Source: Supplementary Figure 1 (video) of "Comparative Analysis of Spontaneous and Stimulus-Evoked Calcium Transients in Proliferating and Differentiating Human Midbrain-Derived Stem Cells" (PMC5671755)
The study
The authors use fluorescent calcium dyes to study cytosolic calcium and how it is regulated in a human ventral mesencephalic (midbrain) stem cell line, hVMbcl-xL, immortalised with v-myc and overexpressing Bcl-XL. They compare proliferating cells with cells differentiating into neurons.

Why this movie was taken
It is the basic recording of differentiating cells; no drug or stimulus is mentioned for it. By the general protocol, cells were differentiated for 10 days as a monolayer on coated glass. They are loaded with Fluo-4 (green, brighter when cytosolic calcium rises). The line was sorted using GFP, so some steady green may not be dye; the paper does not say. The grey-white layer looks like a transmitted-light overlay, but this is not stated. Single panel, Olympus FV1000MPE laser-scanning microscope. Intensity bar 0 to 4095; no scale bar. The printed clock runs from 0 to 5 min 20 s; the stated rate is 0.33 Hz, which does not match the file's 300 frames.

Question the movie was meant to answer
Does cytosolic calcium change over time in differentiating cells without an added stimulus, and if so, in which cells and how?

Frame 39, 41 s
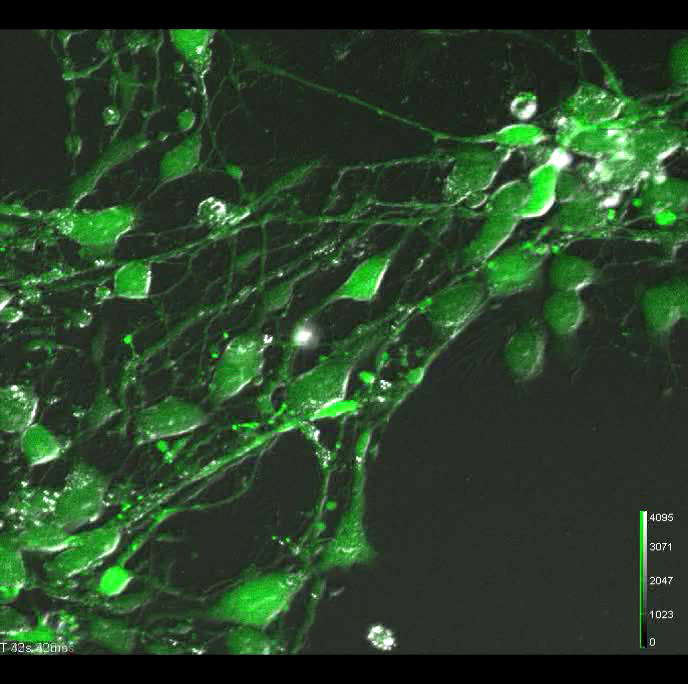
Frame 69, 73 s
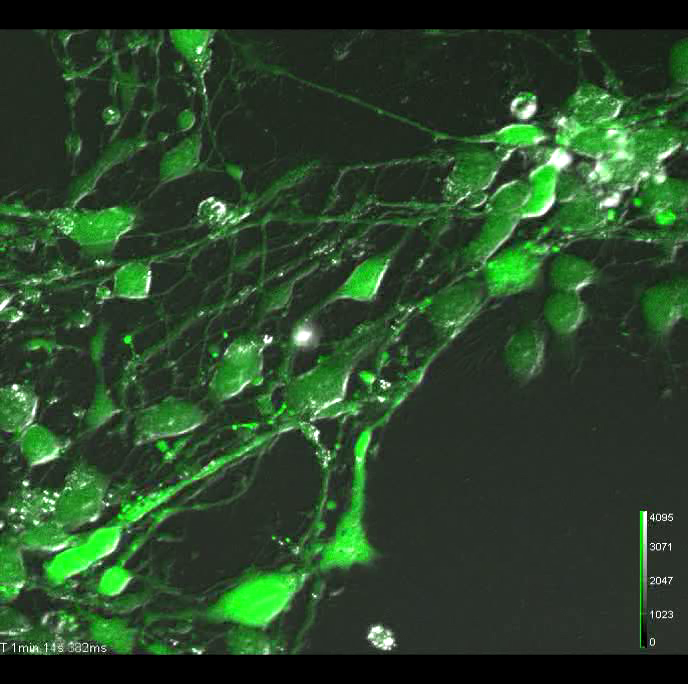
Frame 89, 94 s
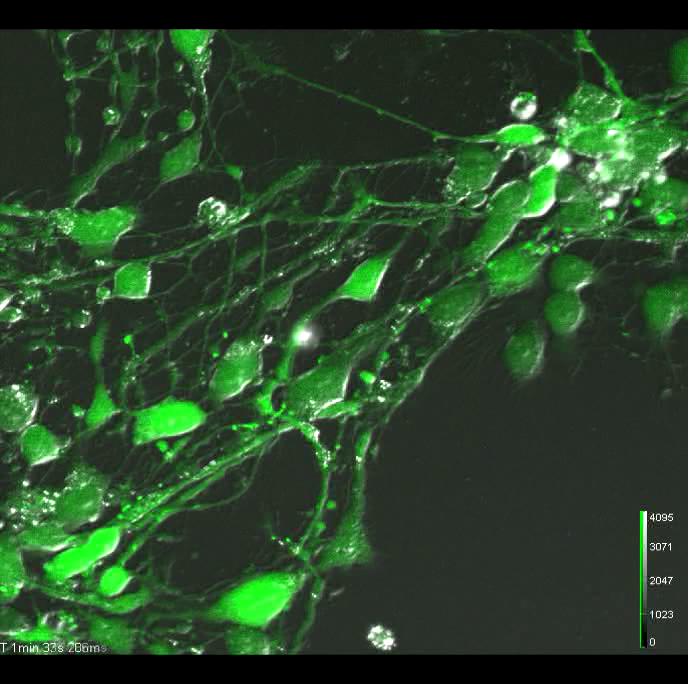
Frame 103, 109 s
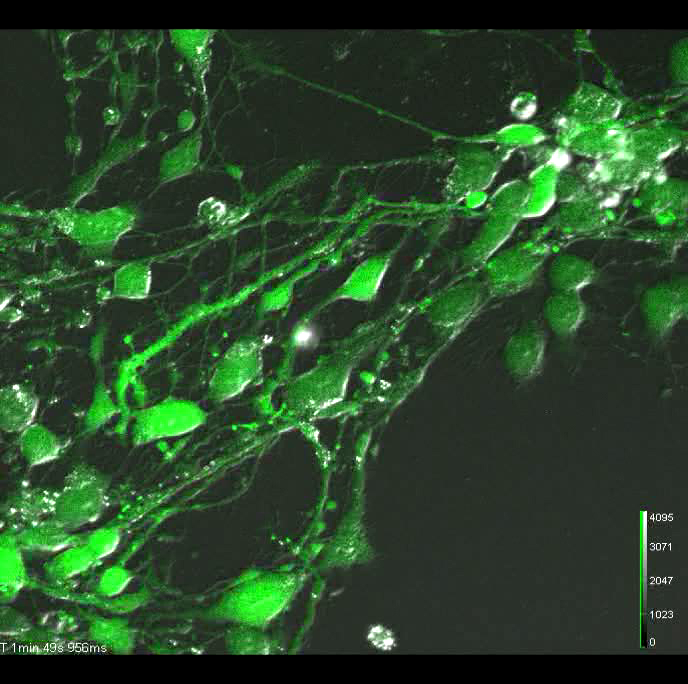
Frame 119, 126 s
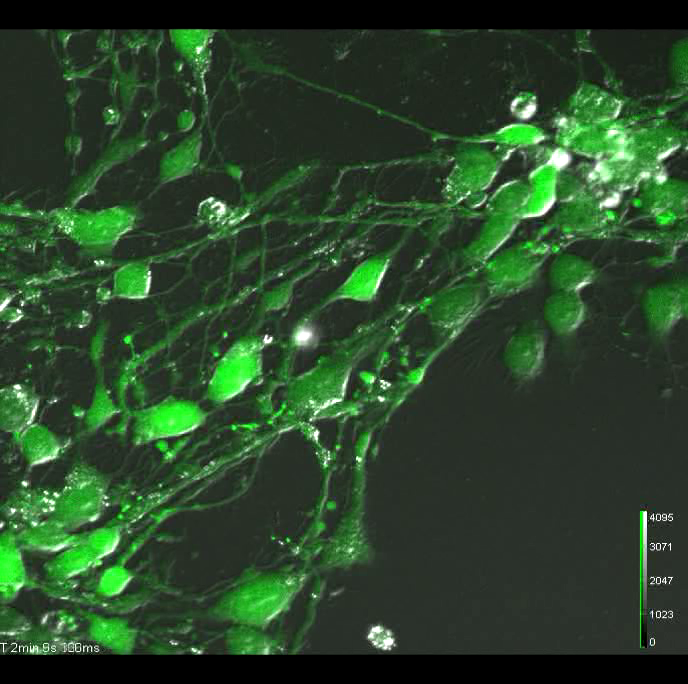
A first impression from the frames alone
Several separate structures may share a recurrence time of about one minute without firing in phase. Seen, using event times in the notes: the triangular-footed cell has strong events near 15, 63, 131, 187 and 243 s; the lower-edge soma near 60, 120 and 177 s; the branched process near 98, 153, 213 and 292 s; and the neurite group near 103, 145, 207, 265 and 318 s. Many intervals are about 45-65 s, but phases differ. Inference: a common cell-level recovery time, such as ER refilling or IP3-receptor recovery, could set the interval without network synchrony. Calcium oscillations set by store refilling are known in other cells. Small event numbers and the 79 s branched-process gap argue for caution.

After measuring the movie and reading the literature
No shared one-minute calcium rhythm found
Young human midbrain neurons flash with calcium again and again, but across the whole field only 22 of 79 gaps between flashes last 45 to 65 seconds, so the apparent shared one-minute rhythm is not supported, although flashes are spaced more evenly than pure chance.

The tests that would settle this, longer recording and manipulation of stores, calcium entry or temperature, cannot be run on one 5-minute movie. What can be tested is whether intervals cluster near a minute across the field. They do not: 22 of 79 intervals fall at 45-65 s, and 1 of 21 repeatedly active structures stays in that band.

The calcium events are real. The file holds 100 scans 3.23 s apart, padded with blended frames. On unblended frames the first reader's event times hold within about 7 s, drift is under half a pixel, and onsets are not tied to codec refreshes.

The list was incomplete. The triangular-footed cell fires again near 162 and 217 s, so gaps of 52-68 s give way to gaps of 23-32 s. The lower-edge soma shows no large event in the last two minutes. The CV of the named structures rises from 0.15 to 0.37. Of 39 units, 18 fire only once or twice. Simulated clocks near 55 s would place 45-77 % of intervals in the band, not 28 %. Any structure with four to six events in 323 s averages about a minute, and selecting regular ones raises agreement.

Some regularity is real and counts in the reader's favour. Intervals are not exponential (AIC 893 against 852 for a gamma). A gamma also fits better than a fixed dead time (857), and at strict peak thresholds the structures are more regular than a 26 s dead time gives (p about 0.005), though not at the loosest (p=0.53). At looser merging the 45-65 s excess also survives (p=0.018). Gradual recovery after each transient would do this. Random spiking after a refractory time is published for calcium spikes in other cells (PMC2917103). Nothing here says what recovers.

'Not in phase' is unsettled too: onsets bunch in 17 thin processes (p<0.001), not in 22 somata (p=0.24). Branches of one neuron counted repeatedly could cause this; coupling is not excluded.

The source paper states that transients 'varied a lot in frequency', plots irregular traces and shows stills of this movie, pointing at the triangular cell. Its roughly three transients per active cell in 20 min argue against a one-minute constant, with other dye and threshold. No interval analysis was found in the paper. These statements cover one field of one culture.

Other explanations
1. A common cell-level clock near one minute set by ER refilling or IP3-receptor recovery: about 10 %. For: intervals do not differ detectably between units (Kruskal-Wallis p=0.51, 14 units; p=0.20, 21 units), low power at 2-7 intervals each; mild regularity beyond a dead time. Against: 28 % in band against 45-77 % for simulated clocks; 18 of 39 units with one or two events; the triangular cell going from 52-68 s to 23-32 s gaps; the paper's about 3.2-3.4 transients per active cell in 20 min (other dye and threshold).
2. Shared timing through coupling or common input: about 10 %. Onsets bunch in 39 structures (variance 6.35 vs 4.3, p=0.003), in 17 thin processes (3.52 vs 2.2, p<0.001), not in 22 somata (p=0.24); 23 well-separated units p=0.07; bunching was also seen between units over 350 px apart. So 'without firing in phase' is not established. Branches of one neuron counted as several units are the simpler, untested cause.
3. Compression, drift or illumination artefact: about 5 %. Against: events rise about 80-130 grey levels with local outlines, onsets not locked to keyframes, drift 0.3 px. Slow dim changes are limited by it.
Light-induced activity may add to the rate (12 onsets in the first 65 s, then 23, 31, 29, 23); no control exists.

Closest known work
Nearest: PMC2917103 (opened, passages): calcium spikes, including spontaneous astrocyte oscillations, are random interval sequences after a refractory time, with SD rising linearly with the mean and time-varying intervals. Same: irregular intervals with a recovery phase. Different: other cells, long records, a model. Left as new: only a rough interval distribution for this human midbrain line, from one field. PMC5671755 (source, opened): same movie, variable rate stated, no intervals. PMC8534573 (opened, passages): differentiating rat cochlear-nucleus stem cells, 1.9 to 23.4 peaks per 5 min by day; rates here lie in that range. PMC6927941 (opened, passages): striatal slow oscillations need store-operated channels, but at about 1.3 mHz. PMC5845705 (opened, passages): interval distributions and synchrony in human stem-cell-derived networks. PMC4166320 (opened, passages): correlated calcium activity in mouse neural progenitors. PMC3534109 (hVM1 clones): not opened.

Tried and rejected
First run failed for memory; first surrogate run gave no output, redone. Two merging thresholds, several dead times and five peak thresholds tested: the 45-65 s fraction stays 20-29 % at standard merging (34 % at looser merging) and the median moves from 58 to 84 s with threshold, so 'one minute' depends partly on the detector. My first reading, that a fixed dead time alone explains the regularity, was weakened by a check and is not kept. Frame numbers mistaken for seconds: no. Field-wide synchrony not accepted, since it rests on processes that may share a neuron. Pooling all 68 regions rejected as double counting.

